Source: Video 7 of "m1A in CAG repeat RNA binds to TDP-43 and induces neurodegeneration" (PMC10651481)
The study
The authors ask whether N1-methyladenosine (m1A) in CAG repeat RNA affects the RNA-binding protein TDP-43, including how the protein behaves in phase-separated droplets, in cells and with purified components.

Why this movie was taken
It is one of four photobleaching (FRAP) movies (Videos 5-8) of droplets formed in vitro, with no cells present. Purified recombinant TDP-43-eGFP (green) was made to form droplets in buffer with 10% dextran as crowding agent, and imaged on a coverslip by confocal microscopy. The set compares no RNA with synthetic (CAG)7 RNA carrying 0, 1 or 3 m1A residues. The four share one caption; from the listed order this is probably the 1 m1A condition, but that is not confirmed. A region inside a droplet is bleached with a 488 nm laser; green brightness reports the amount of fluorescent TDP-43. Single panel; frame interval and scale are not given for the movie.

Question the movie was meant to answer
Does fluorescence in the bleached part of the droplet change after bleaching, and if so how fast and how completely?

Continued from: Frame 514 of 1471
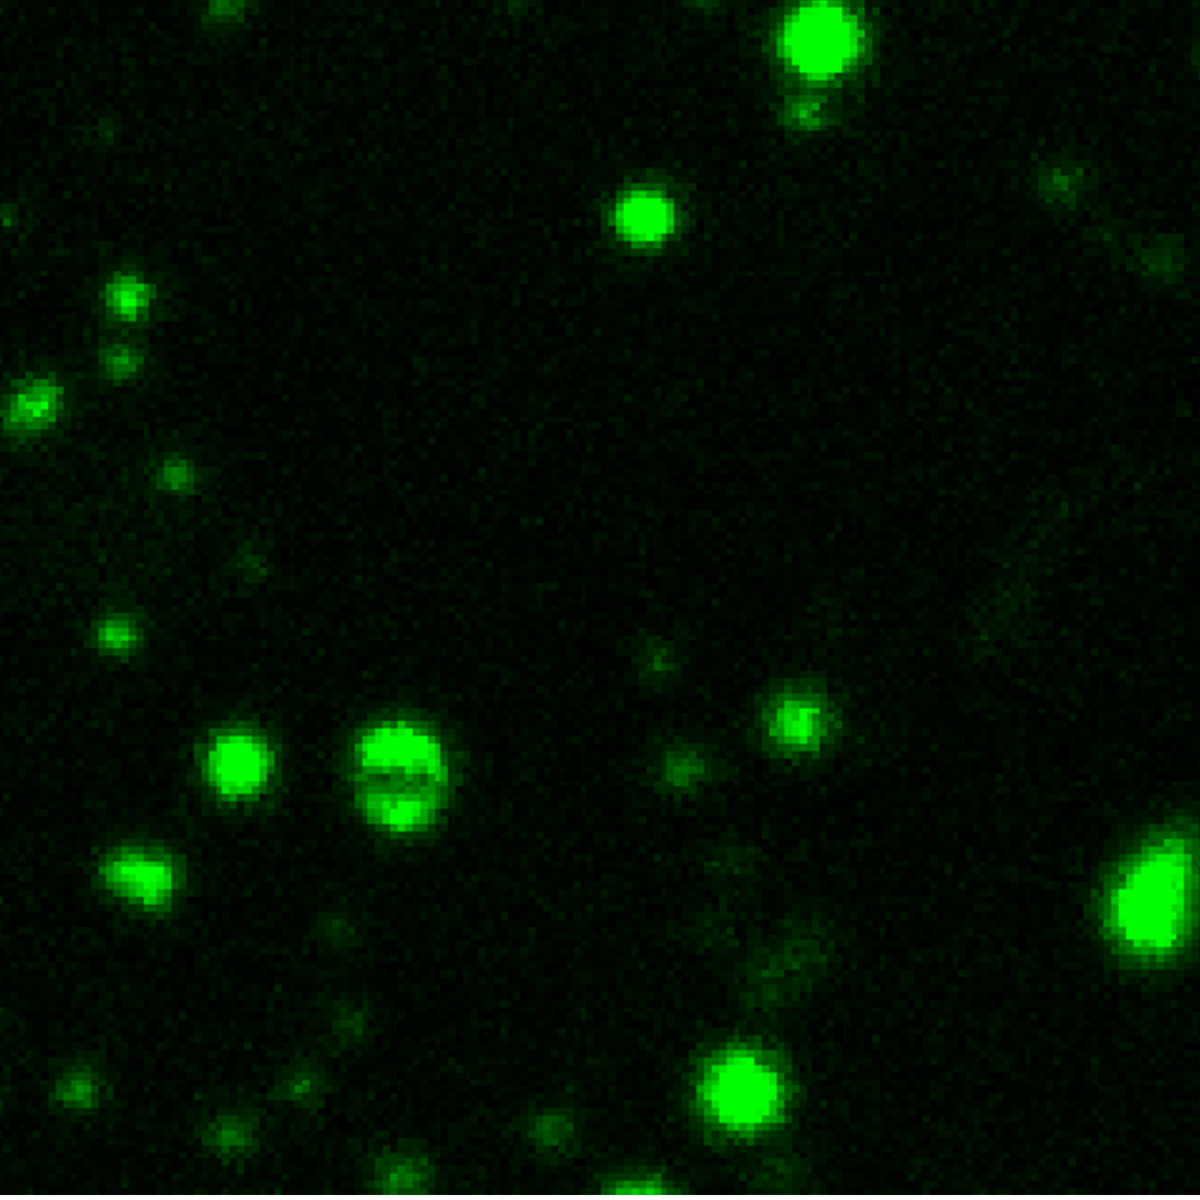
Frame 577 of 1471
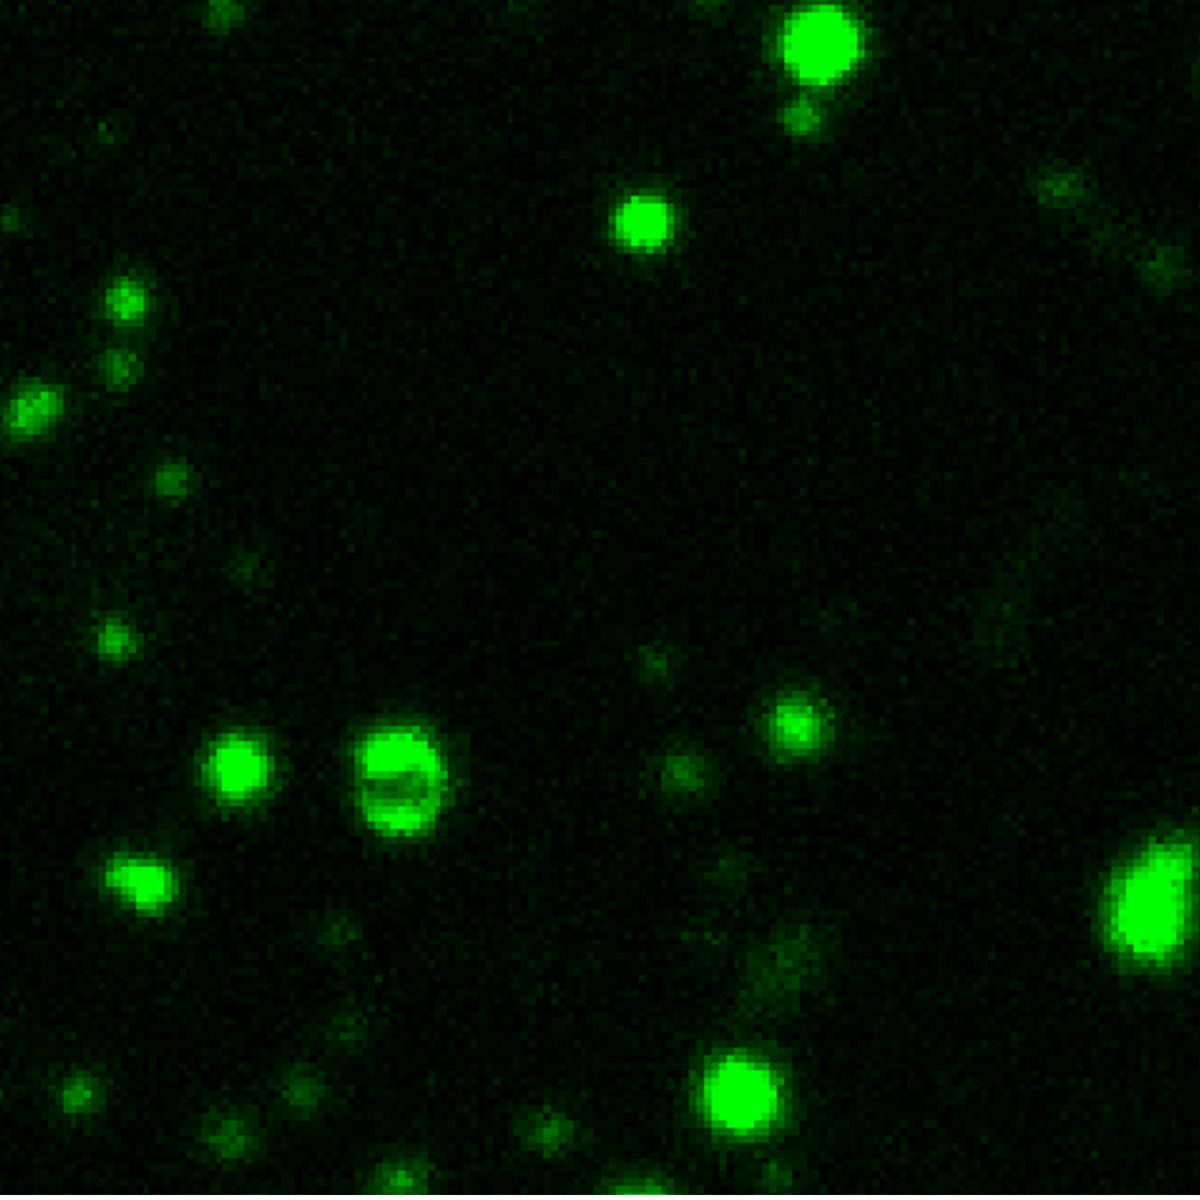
Bleached and unbleached TDP-43 in the target droplet are still only partly mixed, and the mixing is uneven along the band. By about 39% of the movie, fluorescence joins the two caps along one side of the droplet, and the dark zone is shallower there, staying darkest toward the opposite side. That end of the band has been the brighter one since the first image, so it was probably bleached less completely, or receives unbleached protein faster through the droplet's outer layer or from the dilute phase. It has now gained again, while the opposite end has not.

The band's core is slightly brighter than at frame 514 but the dark zone is no narrower: it reaches a little further into the smaller cap, whose strongest signal forms a crescent along the outer surface. Bleached molecules spreading into that cap would produce this, since exchange runs both ways, although a focus change could expose a differently bleached section, so this redistribution is tentative.

The round unbleached neighbour is within a few per cent of its starting signal, which argues against general bleaching as the cause. The elongated neighbour stays unrounded, so a slow, viscous or partly gelled phase still fits.

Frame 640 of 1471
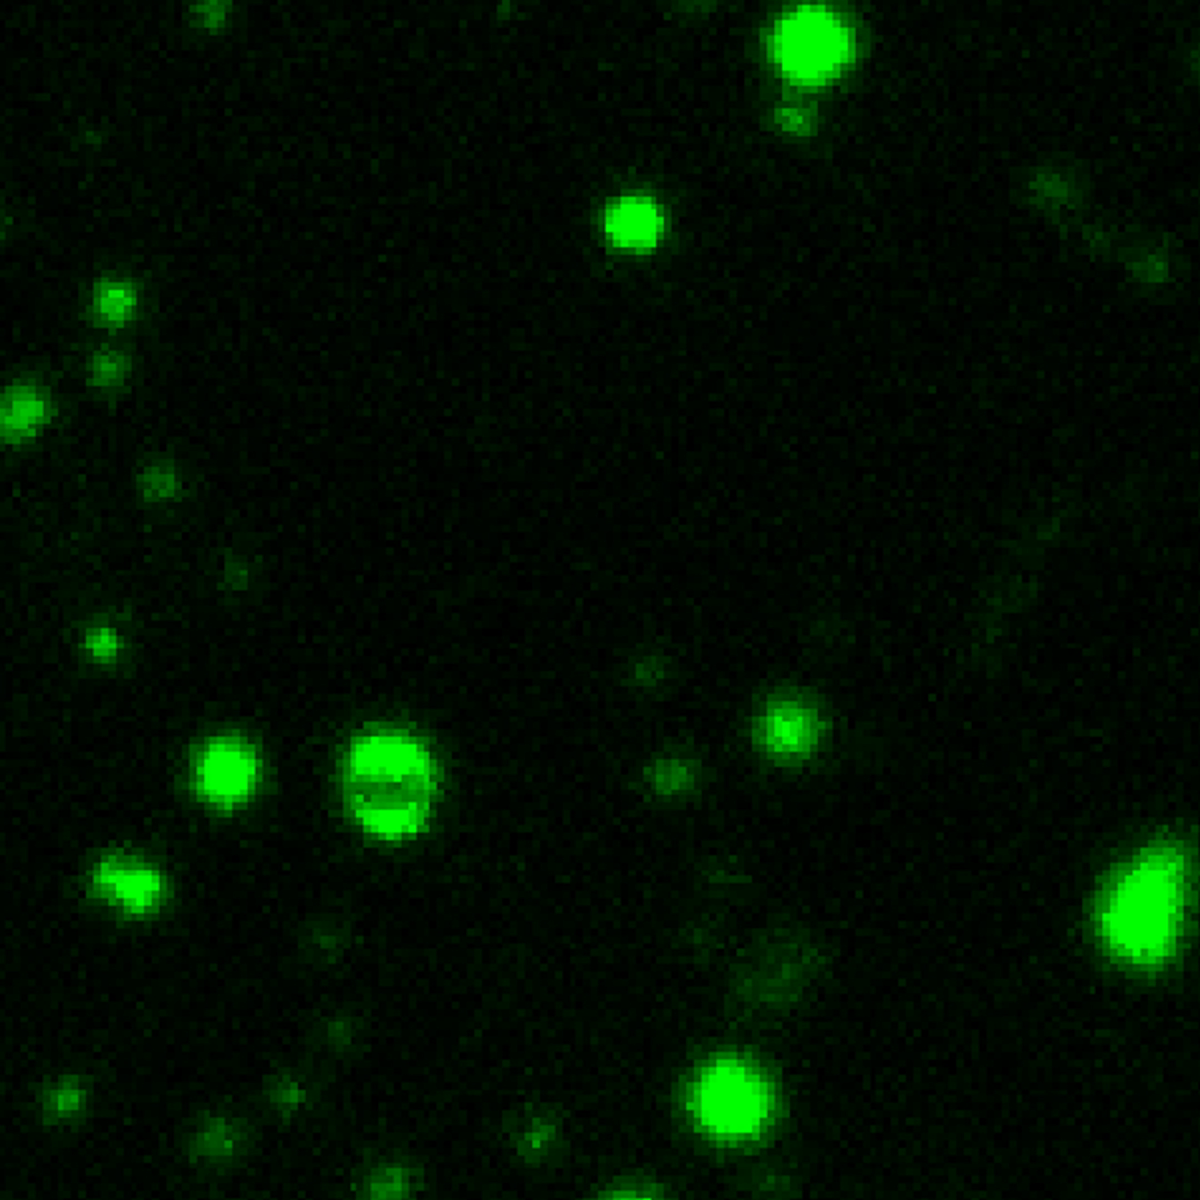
TDP-43 in the target droplet is still only partly mixed at about 44% of the movie, though the bleached band is now narrower and shallower than at frame 577, with its core at about half of the larger cap's displayed brightness. Fluorescence has filled back toward the smaller cap, leaving a thin dark strip next to the larger cap and an intermediate zone beside it. Slow interchange of bleached and unbleached protein would give this graded profile, with the strip marking where the least replacement has occurred.

The crescent-shaped smaller cap I described at frame 577 has not lasted, so that feature was probably a change in focal section or noise. The lengthwise gradient has lasted: the same end of the band remains brighter, though the darker end has gained too.

The whole droplet's signal is about half as high again as at the start, while the round unbleached neighbours have risen by only 3-7%. The elongated one is still unrounded, so the phase still behaves as viscous or partly gelled.

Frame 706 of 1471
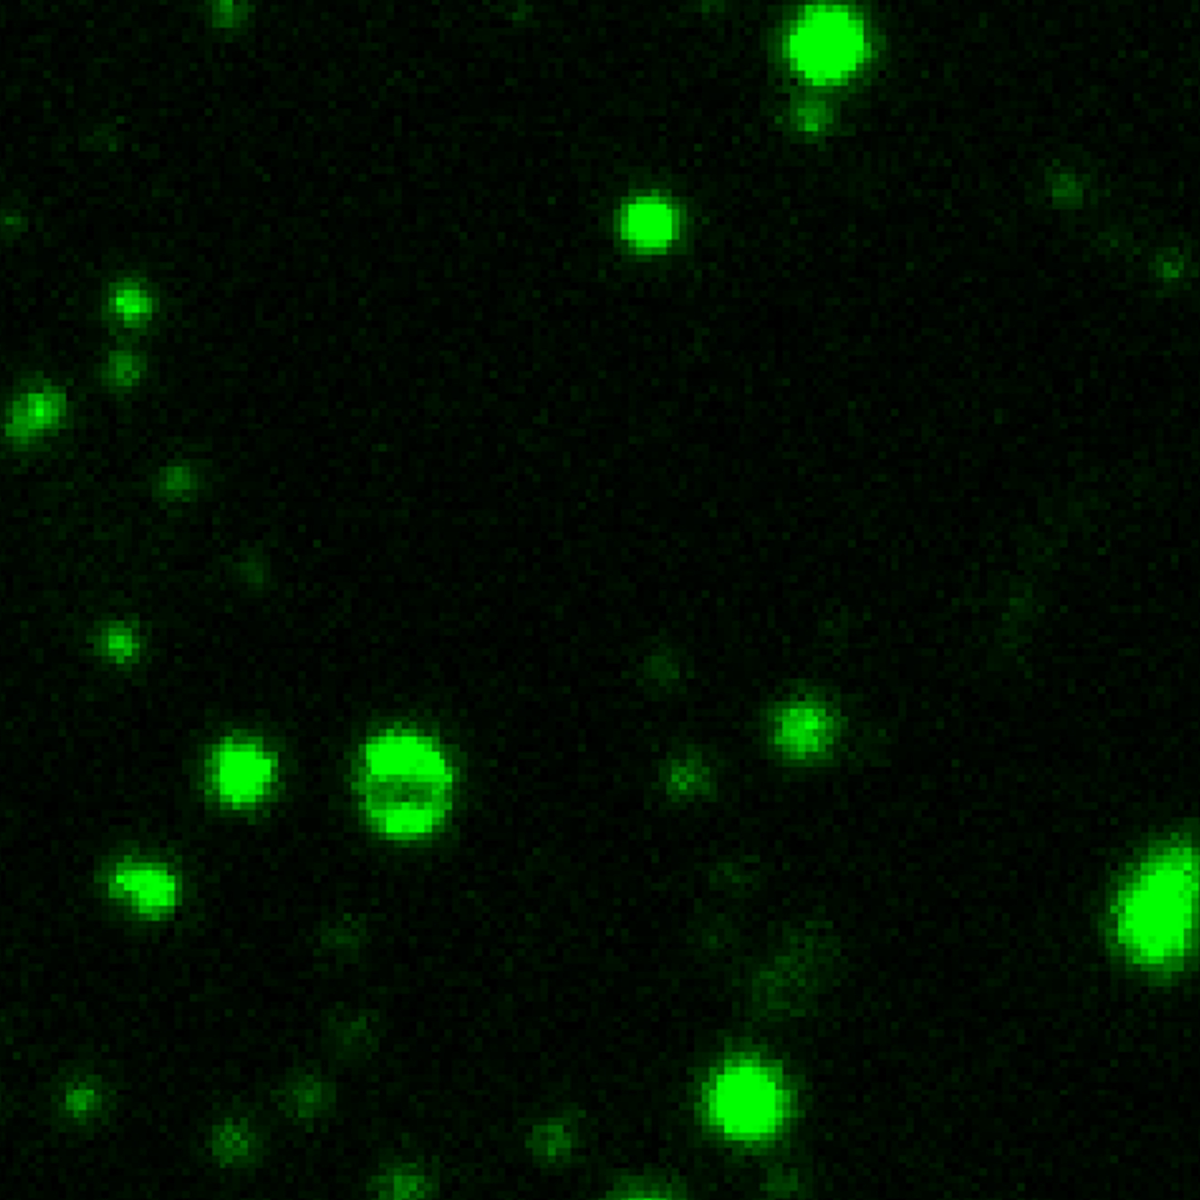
TDP-43 in the target droplet shows little net mixing in the band's core over this interval. Close to halfway through the movie, a dark band still separates the two caps, about as wide and as deep as at frame 640, while its two ends have brightened. The narrowing I described at frame 640 has held but not progressed.

The larger cap still meets the band at a fairly sharp edge. This is weak evidence for immobile protein, because the cap is clipped at the display ceiling, which sharpens its boundary, and because the core has already risen to about half of the cap's displayed level from less than a fifth at the start. Slow exchange remains the simplest reading, with any tightly held fraction still undetermined.

The round unbleached neighbour remains bright, so general bleaching is unlikely to be hiding a large recovery. The elongated neighbour is still unrounded. All droplets have shifted together, which indicates field drift rather than independent droplet movement.

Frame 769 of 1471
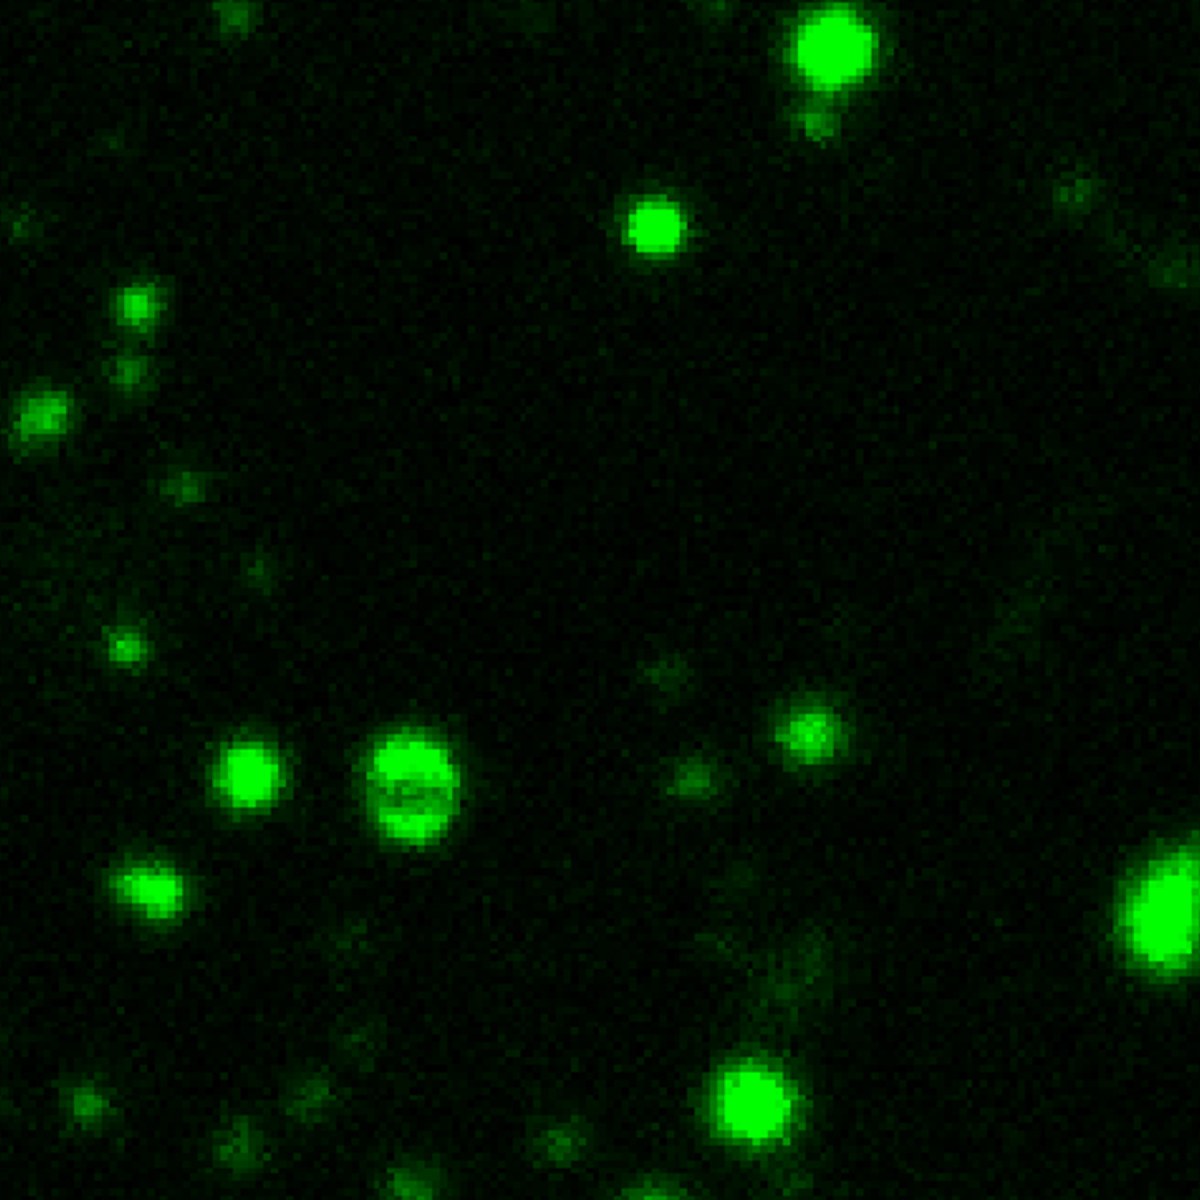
TDP-43 in the target droplet is still incompletely mixed just past halfway, although the bleached zone is slightly narrower and its edge at the larger cap is now ragged rather than sharp. Slow interchange of bleached and unbleached protein would soften that boundary, but one noisy edge needs to persist before it counts as progress.

A patchy dark core remains, and the smaller cap's inner edge also grades into it. Both caps stay strongly fluorescent without a clear draw-down, though display saturation could hide a modest loss. The round unbleached neighbour keeps its signal, so general bleaching is not masking a large recovery. The elongated neighbour's two lobes are less distinct, but it remains elongated, so this is not yet evidence of liquid-like relaxation.

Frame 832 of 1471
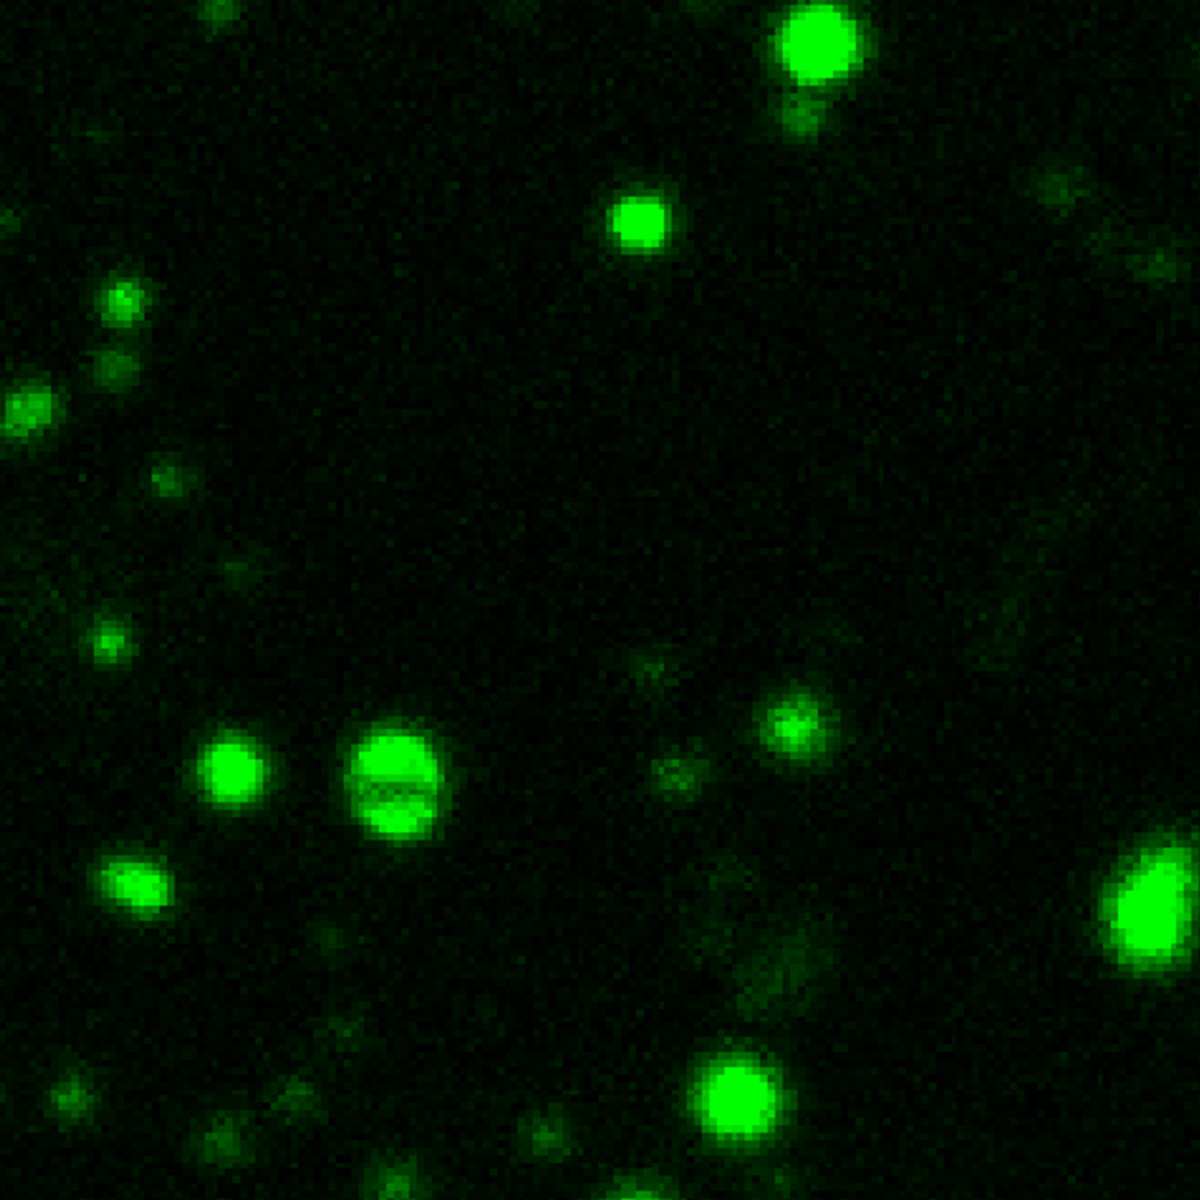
TDP-43 in the target droplet remains only partly mixed at about 57% of the movie. The bleached band is clearly narrower than at frame 769, mostly because the smaller cap's fluorescence reaches further inward, and the remaining strip is slightly brighter. Slow entry of unbleached protein from that cap could explain this. It continues a trend seen across many images, from a band spanning more than 40% of the droplet's height at the start to about a tenth now at the same brightness level.

The larger cap again meets the band at a straight, fairly sharp edge, so the ragged boundary at frame 769 was probably noise rather than progress in mixing. The persistent strip still fits slow exchange, an immobile fraction, or both.

The round unbleached neighbour keeps its signal. The elongated neighbour now looks like one smooth oval, with its lobes hard to distinguish for a second time. Slow merging of two joined droplets could do this, but so could a focus change, and it has still not become round.

